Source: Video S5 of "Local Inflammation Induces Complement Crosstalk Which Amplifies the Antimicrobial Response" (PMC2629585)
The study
The authors mix bacteria with diluted human serum from healthy volunteers or infected patients and film them. They compare a "normal" condition (pH 7.4, 2.5 mM calcium) with an "infection-inflammation" condition (pH 6.5, 2 mM calcium, patient serum), and ask what part serum proteins, including the heat-sensitive complement system, play in what happens to the bacteria.

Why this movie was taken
It is one of a set of comparison films that also includes untreated patient serum, healthy serum and buffers without serum. Here Pseudomonas aeruginosa PAO1 carrying the pDSK-GFP plasmid is mixed with 10% heat-inactivated patient serum in MBS buffer (pH 6.5, 2 mM calcium). Green is GFP made by the bacteria; the authors estimate the percentage killed from the fluorescence images. Single panel, fluorescence microscopy, magnification 63×1.6, one image every 15 s for 30 min. Scale bar 20 µm. No clock is printed.

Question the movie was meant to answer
What happens to the number, brightness and position of the GFP-labelled bacteria over 30 min in heat-inactivated patient serum under the infection-inflammation condition?

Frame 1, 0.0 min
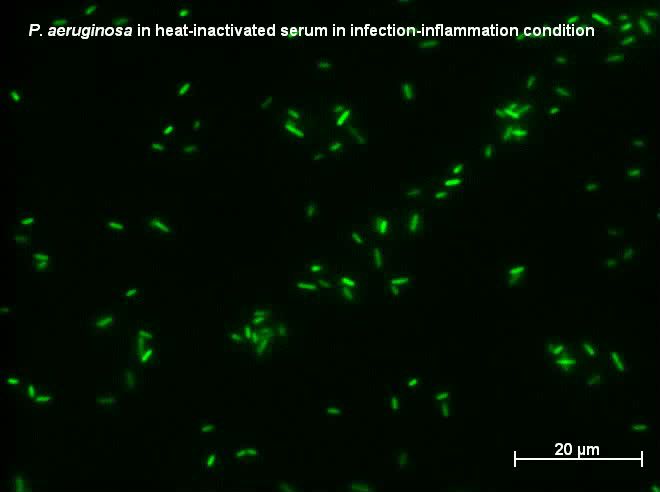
Each glowing rod is a living or recently living *Pseudomonas aeruginosa* cell that has made GFP from its plasmid and holds it in the cytoplasm, inside a Gram-negative envelope of two membranes. The reporter therefore mainly tests the inner membrane: if that is breached, GFP should leak out and the rod should fade, although bleaching or acid quenching at pH 6.5 could also dim it. Damage confined to the outer membrane would not show.

In active serum, antibodies and pattern-recognition proteins such as C-reactive protein and ficolins bind the bacterial surface and trigger complement, which can end in membrane attack complexes. In *E. coli* these pores open the outer membrane within minutes, while inner-membrane damage and killing follow later (PMC6395757). Heating destroys labile complement components but largely spares antibodies, so this film asks what patient serum can still do, by agglutination or killing, without a working cascade.

At the start, roughly a hundred bacteria are intact by this measure: most are sharply bounded rods about 1.5–3 µm long, filled with GFP. Brightness varies from cell to cell, probably from differing plasmid expression and, for blurred rods, from lying out of focus. Many cells are single or paired, but some already sit in loose groups, one of about ten. Whether serum proteins agglutinated them or they settled together cannot be told from one frame.

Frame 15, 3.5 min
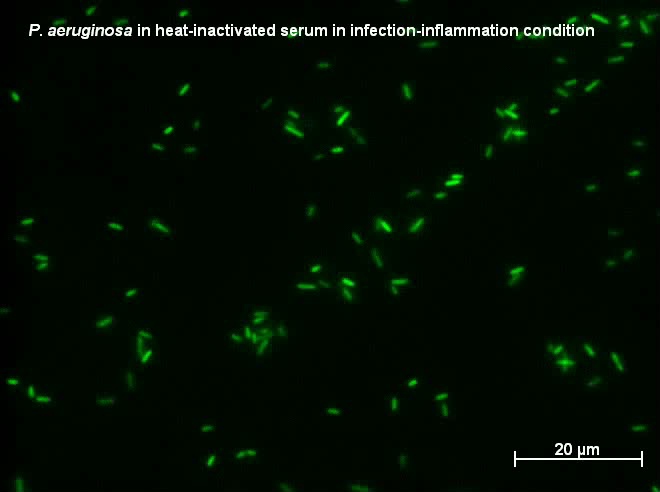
The bacteria are keeping their GFP: after 3.5 minutes in the heated serum nearly every rod is still present, sharply outlined and filled, with at most a slight general dimming that focus or bleaching could explain. No cell clearly fades in place, so there is no sign yet of inner-membrane failure. That says little about complement this early, since in *E. coli* cytoplasmic GFP stays put for the first 15 minutes even when active serum opens the outer membrane (PMC6395757).

Most cells hold their exact position and angle, so they are probably stuck to the glass. A few are held more loosely. In the diagonal band, two neighbours swing to new angles between 0.8 and 1.3 min, and one rod settles alongside another. By 1.3 min another rod has left the upper cluster as one appears beside it; later two rods there vanish while two appear nearby, which suggests relocation rather than lysis. Weak polar attachment with Brownian motion, flagellar motion or a small movement of the fluid could explain this. The groups are not growing, so agglutination is not progressing visibly.

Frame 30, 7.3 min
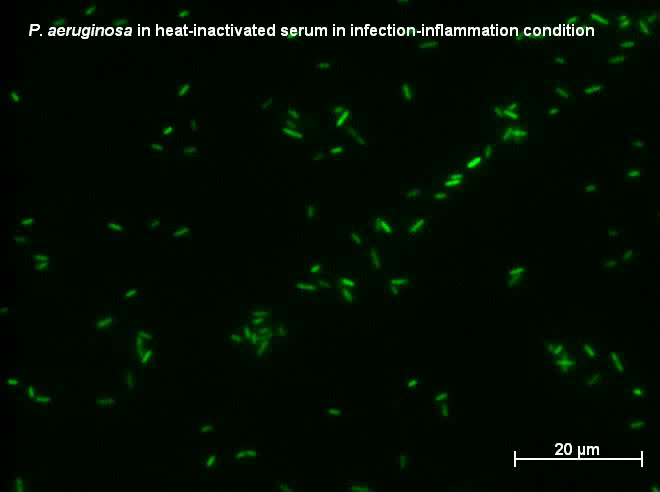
The population is still not being emptied at a detectable rate: nearly all residents stay put, outlined and full of GFP, and arrivals offset the few losses. A very bright cell appears at the left edge at 5.3 min, near the centre-left at 5.5 and beside the pair in the diagonal band at 5.8, where it stays. If it is one cell, it crosses about 70 µm at a net 2.3 µm/s in a nearly straight line. That is far below the 24 µm/s measured for freely swimming PAO1 (PMC7820011), so slow carriage by the fluid is as plausible as swimming.

Residents dim by roughly a tenth more during this interval, all together. Bleaching or drifting focus could do this. The newcomer outshines them, but one bright cell may simply express more GFP.

A lower rod repeatedly changes angle around one spot, as if tethered, probably by one pole. On the left, what looked like one long rod resolves at 5.0 min into a faint short cell and one about three times as bright, 4–5 µm away. Their inequality argues for two overlapping cells parting rather than a division.

Another lower rod dims at 4.0 min and is almost gone by 4.3, through detachment or leakage. The largest cluster is not recruiting cells.

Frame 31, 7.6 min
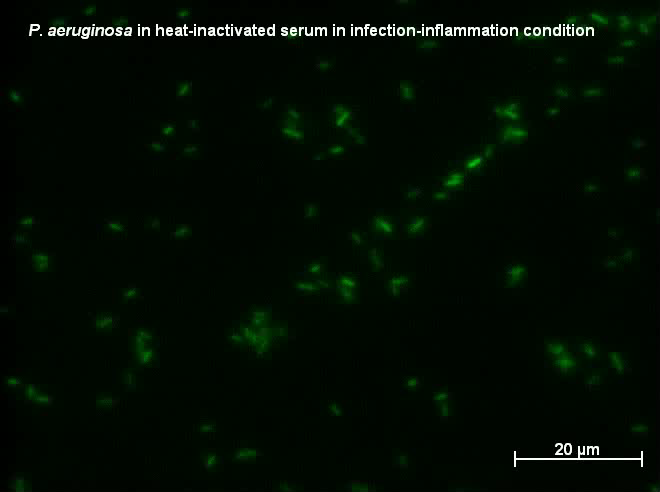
The bacteria have almost certainly not been breached in these 15 seconds. Nearly every rod dims and blurs at once, in every part of the field, while keeping its place, which fits a loss of focus. Leakage through attacked membranes would not broaden rods, and would be expected to take minutes rather than one 15-second step, so this dimming should not be counted as killing, though a few real leaks could be hidden in the blur until focus returns.

The residents stay anchored: the diagonal band, the pairs and the largest cluster keep their arrangement, and the cluster's broader look is blur rather than recruitment. The lower rod that pivots about one spot has turned again, so its attachment remains loose; Brownian motion could do this as well as a flagellum. One compact, bright cell at the right edge, below the lower-right group, is gone. It had been there only at 7.3 min and not in the preceding view, so it was a passing visitor and not a resident that burst.

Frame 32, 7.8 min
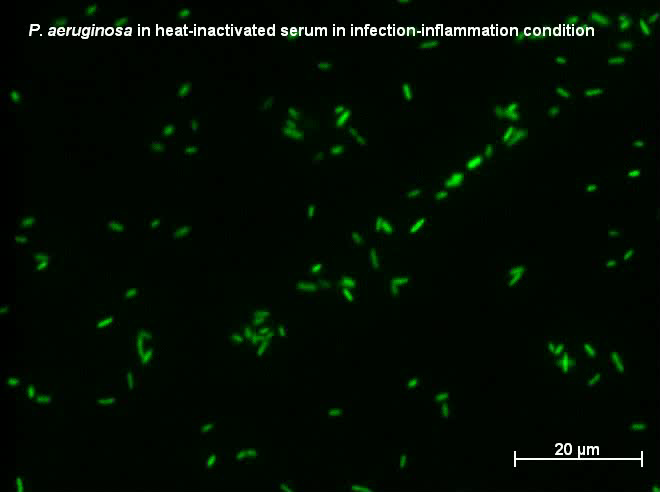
The bacteria kept their GFP through the dip. Rods across the whole field are again bright in the same places, including the diagonal band, the V-shaped pairs and the isolated cells on the left. A perforated cell could not refill itself in 15 seconds, since GFP synthesis and chromophore maturation take minutes or longer, so this recovery confirms that the dimming was a loss of focus and not membrane attack. Few if any leaks were hidden in the blur.

The rods are also about a quarter brighter than they were at 7.3 min, close to their level in the first minute. Most of the slow dimming seen so far was therefore reversible, probably focus drift, rather than bleaching or leakage.

The largest cluster resolves into about ten separate rods, so the bacteria there have not recruited more neighbours. The loosely held lower rod has swung from a slant to nearly horizontal around almost the same spot, which again fits a tether, turned by Brownian motion or a flagellum. The compact visitor at the right edge has not returned.

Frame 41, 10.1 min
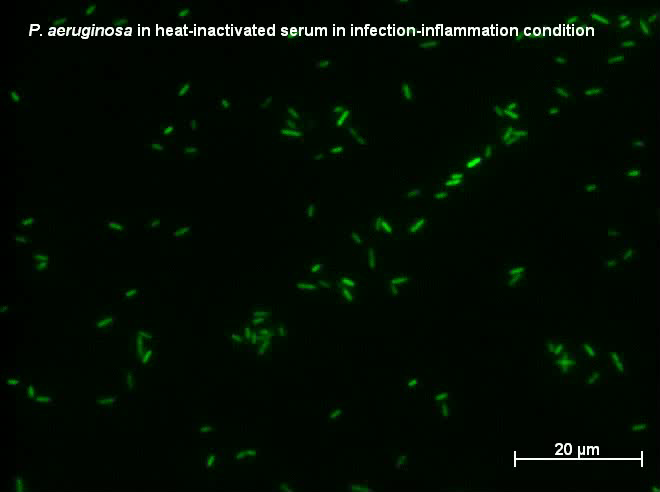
The bacteria are still holding their GFP. Almost every rod seen at 7.8 min remains in place at 10.1 min, so there is still no wave of lysis. A second field-wide blur at 8.1 min reverses over the next minute, again without emptying cells. As focus sharpens, a merged bright spot in the diagonal band separates again into the two parallel rods seen before the dip, so it was neither one swollen cell nor a fresh recruit.

Between 9.3 and 10.1 min the rods lose about a fifth of their brightness together, despite crisp outlines. So abrupt and uniform a step, after more than a minute of little change, points to focus or illumination rather than bleaching or leakage. One rod near the bottom edge does more than this: it turns by about 35° at 9.8 min and becomes notably faint and blurred by 10.1, probably by lifting out of focus at one end, though it could be leaking.

Loose attachment persists: the pivoting lower rod has tilted again by 9.1 min, and a new rod appears between the two upper-left groups at 10.1 min. The largest cluster has not grown.

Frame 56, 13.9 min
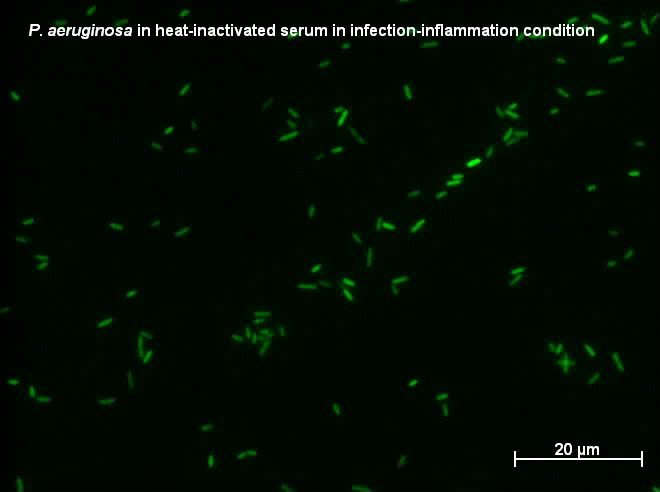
The bacteria are still mostly anchored and full of GFP: by 13.9 minutes nearly every resident keeps its place and outline, and shared dimming, which went on to about 10.6 min, has since almost stopped. The faint rod near the bottom edge has regained contrast relative to its neighbours, so it had probably tilted or lifted out of focus rather than leaked.

What changes is attachment. The rod that appeared between the upper-left groups at 10.1 min had left by 10.3, so it was only a visitor. A bright cell appears on the left at 11.6 min, beside an isolated resident left of the band at 11.8, by the upper band at 12.1, and then near the upper-right corner, where it settles at 12.6 and stays. If it is one cell, it covers nearly 90 µm on a diagonal course, at a net 2 µm/s slowing to under 1. This may be convoluted swimming or slow carriage by the fluid. Others stay held but turn: one below the band rocks back and forth, suggesting a polar tether.

One rod at the lower right edge is intact at 13.4 min, dimmer at 13.6 and gone by 13.9, through detachment or leakage. The largest cluster still recruits no cells.

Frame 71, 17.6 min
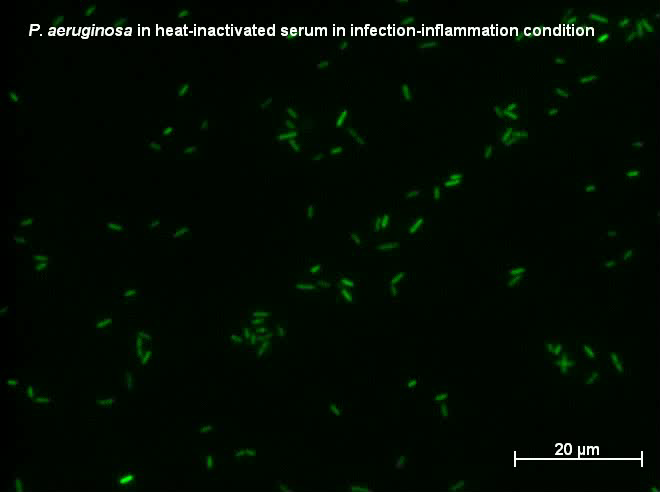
The bacteria are still keeping their GFP, so nearly four more minutes in heated serum bring no wave of lysis: most residents hold their places and outlines, with only slight further shared dimming.

The main event is a disturbance at about 15.6–15.9 min. The brightest rod in the diagonal band turns at 15.4 and is gone at 15.6, and about ten loosely held rods in separate groups turn or shift in the same two steps, while firmly attached neighbours do not move. A shared cause, probably a brief movement of the fluid, fits better than flagella acting independently. Equally bright cells then appear near the upper-right corner, beside the lower-right group and at the bottom edge, where one settles by 16.9. If one of these is the band cell, it left intact, though this cannot be proved.

Near the upper right, one rod at a new position replaces two by 15.9 min. Just after this, at 16.1, a rod joins the leftmost of the upper groups and stays, so a small group gains a member. By 17.1 a rod below the band swings from upright to nearly horizontal about its upper end, supporting a polar tether.

The largest cluster still recruits no cells.

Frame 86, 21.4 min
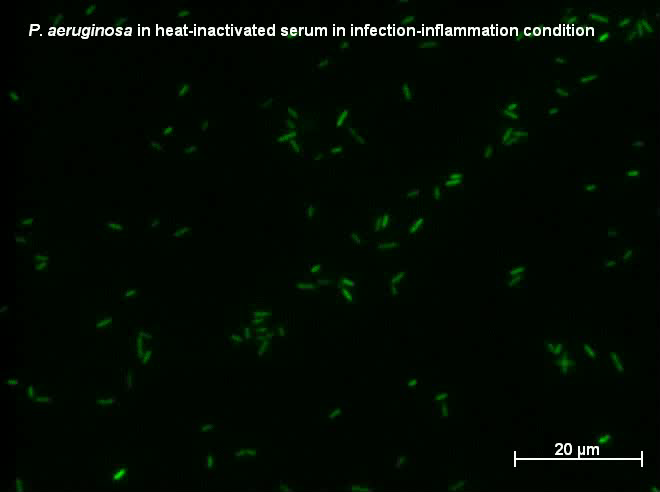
The bacteria are still holding their GFP as a population: most residents stay in place with clear outlines, and further dimming is slight and shared, so heated serum still produces no wave of lysis.

The losses are individual. At the edge of the lower-right group, one rod clear at 17.9 min is nearly invisible at 18.2 and gone by 18.4, while its neighbours remain clear. Fading in place makes this a candidate leak, but the same rod had been turning around 16 min and was loosely held, so lifting out of focus before detaching is at least as likely. A much brighter cell is seen above that group only at 18.2 min; another bright one settles near the lower right edge at 20.9. Free cells are therefore still exchanging between surface and fluid.

The attached cells are otherwise quiet, with few turning in any step. A lower rod swings to the opposite slant by 19.7 min, and the bright arrival near the bottom also turns slightly. One rod leaves the upper-right group, and the largest cluster loses one by 19.4 min, arguing against progressive agglutination.

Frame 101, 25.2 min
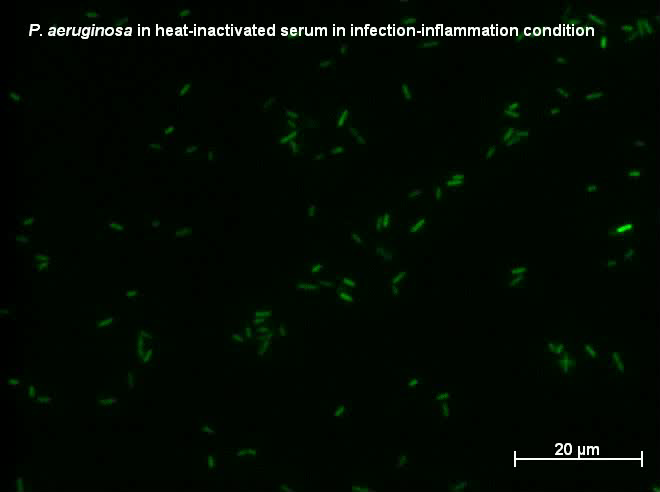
The bacteria still hold their GFP as a population, with no wave of lysis by 25.2 min, while a few cells keep exchanging between surface and fluid. A very bright rod is at the lower left at 22.4 min, one is in the band's upper fringe at 22.7, and one rests above the band from 22.9 to 23.7 before leaving. Others pass the lower left and centre-left, and one stops beside a faint resident on the right at 25.2. At 23.7 min three such cells are visible at once, so more than one visitor is involved. They have been in the serum as long as the residents, so time in serum alone cannot explain the residents' fading; bleaching in the illuminated field can. Yet visitors match the brightest cells at the start, so high expression probably contributes. The bright arrival near the bottom had lost about a quarter of its glow since 17.1 min, much like residents, before leaving by 24.2, probably intact.

The lower tethered rod sweeps through several angles. At 25.2 min several loosely held rods shift in one step: one upper-right rod moves about a cell length, and in the band one clear rod becomes a faint blur. Tilting out of focus is likely, but leakage is possible. The largest cluster recruits no cells.

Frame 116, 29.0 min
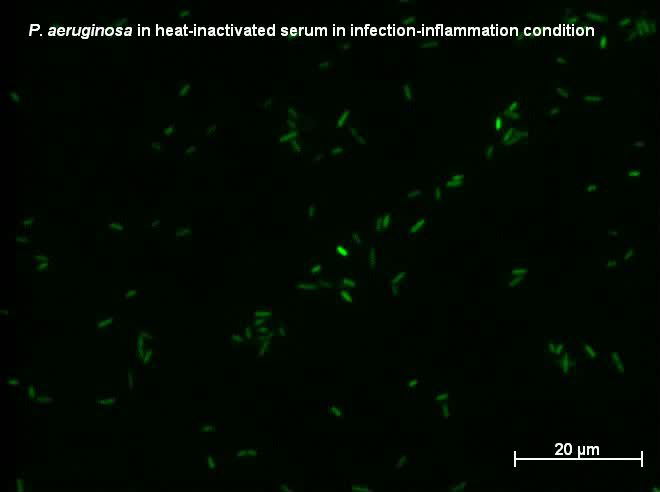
The bacteria near the end of the half hour still hold their GFP: most long-term residents remain outlined in place, dim but not emptied. The rod in the diagonal band that had blurred by 25.2 min is upright again by 25.5 and stays so, which shows it had tilted or lifted rather than leaked.

Free cells keep reaching the surface. The bright visitor on the right has left by 25.7 min, leaving its faint neighbour. Another bright cell appears at the left edge at 27.0, further in at 27.2 and in the band at 27.5, where it turns but stays; if it is one cell, it came some 50 µm at a net 1.7 µm/s, swimming erratically or carried. A second bright arrival joins the upper-right group at 28.2.

The lower tethered rod keeps changing slant. A rod to the right of the upper-right group swings from horizontal to upright at 27.7 and is back by 28.5, so it too is loosely tethered. The largest cluster recruits none. Heated serum thus produces neither visible mass lysis nor progressive agglutination, consistent with lost complement activity.

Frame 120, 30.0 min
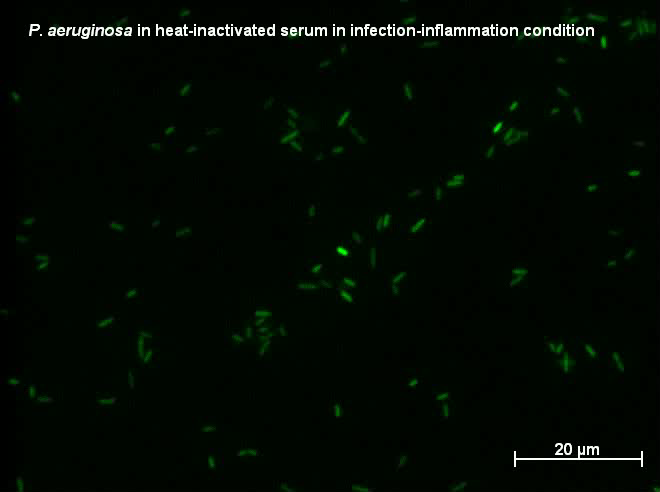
The bacteria finish the half hour still holding their GFP: in this last minute nearly every resident keeps its place, outline and remaining glow. One cell is lost from the upper-right group, where the lower rod of a V-shaped pair disappears between 29.0 and 29.2 min. It probably detached, though abrupt leakage would look the same.

The rest of the activity is loose attachment. The bright arrival in that group swings from upright to slanted and stays there, the one in the diagonal band turns nearly horizontal and back within 30 s, and the lower tethered rod rotates to upright. To the right of the group, the loosely tethered rod swings again in the final step, from horizontal to steep, its middle moving 3–4 µm as it did at 27.7 min.

Over 30 minutes, about nine in ten starting positions still hold a rod and the total stays near a hundred, while a typical rod falls to about 40% of its early brightness. In the paper's companion film without serum, at the same pH, rods fade to nearly the same level, so the fading needs no serum; bleaching is the likeliest cause. Retained GFP shows an intact inner membrane rather than viability, so non-lytic damage could go unseen.

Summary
*P. aeruginosa* cells hold cytoplasmic GFP behind two membranes, so a cell whose inner membrane fails should empty and fade. Active complement can cause this through membrane attack complexes, which open the outer membrane first and the inner one later (shown in *E. coli*, PMC6395757). Heating disables complement's labile components but largely spares antibodies. Here the bacteria kept their GFP: of about a hundred starting positions, roughly nine in ten still held a rod at 30.0 min, and the total barely changed. At 7.6 min nearly all dimmed together but recovered by 7.8 min to about their starting level, too fast for new GFP, so this was lost focus, which also explains most of the earlier dimming. After a further shared step at 9.3–10.6 min, brightness declined slowly to about 40%. The companion film in the same buffer without serum declines just as far, so the fading does not need serum; bleaching is the likeliest cause.

Most cells were probably stuck to the glass. A few turned about fixed spots, left or arrived. Bright visitors crossed the field from 5.3, 11.6 and 27.0 min, and about ten loosely held rods shifted together at 15.6–15.9 min, suggesting the fluid moved. Some individual losses, such as the rod fading at 18.2 min, could be leakage or detachment. The largest cluster of about ten never grew and lost one, and one small group gained a cell, so agglutination did not visibly progress.

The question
Over 30 min in heat-inactivated patient serum, the number of labelled bacteria changed little, with scattered losses and arrivals. Brightness fell by more than half, broadly and partly in steps, without a wave of emptying cells. Positions were mostly fixed, apart from a loosely held or mobile minority. The frames at 0.0, 13.9, 21.4 and 30.0 min show this; 7.6 min must be excluded as out of focus. In the companion film with untreated patient serum, typical rods lose half their brightness by about 7 min and visible rods fall from about 75 to 3, although its darker display exaggerates the end. The contrast supports a heat-sensitive serum activity, fitting complement, but one film of each cannot identify the component. Retained GFP does not prove viability, and a few leaks cannot be ruled out; plate counts are needed.

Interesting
First, newly arrived cells often outshine residents, as at 21.4 and 30.0 min. They have been in serum equally long, so less bleaching is plausible, but they match the brightest cells at the start, so high expression probably contributes too. Varying the exposure, or comparing with a field not illuminated until 30 min, would separate these.

Second, the visitors' net speed is only about 2 µm/s on several nearly straight, left-to-right passages, against about 24 µm/s for freely swimming PAO1 (PMC7820011). Slow fluid drift could carry them, and the shared turning at 15.6–15.9 min fits a brief flow. It may also turn tethered rods, such as the lower rod that repeatedly reverses its slant. I am confident that it pivots, but not what drives it. Faster imaging with flagellar-motor mutants and inert beads could tell.

Third, residents show no obvious elongation or division in 30 min. The apparent long rod that became two by 5.0 min was probably two overlapping cells, since they differ threefold in brightness. Buffer, acidity or serum may restrain growth, or the film may be too short. Confidence is moderate. Longer filming with length measurements, with and without serum at both pH values, plus viable counts, would test this.

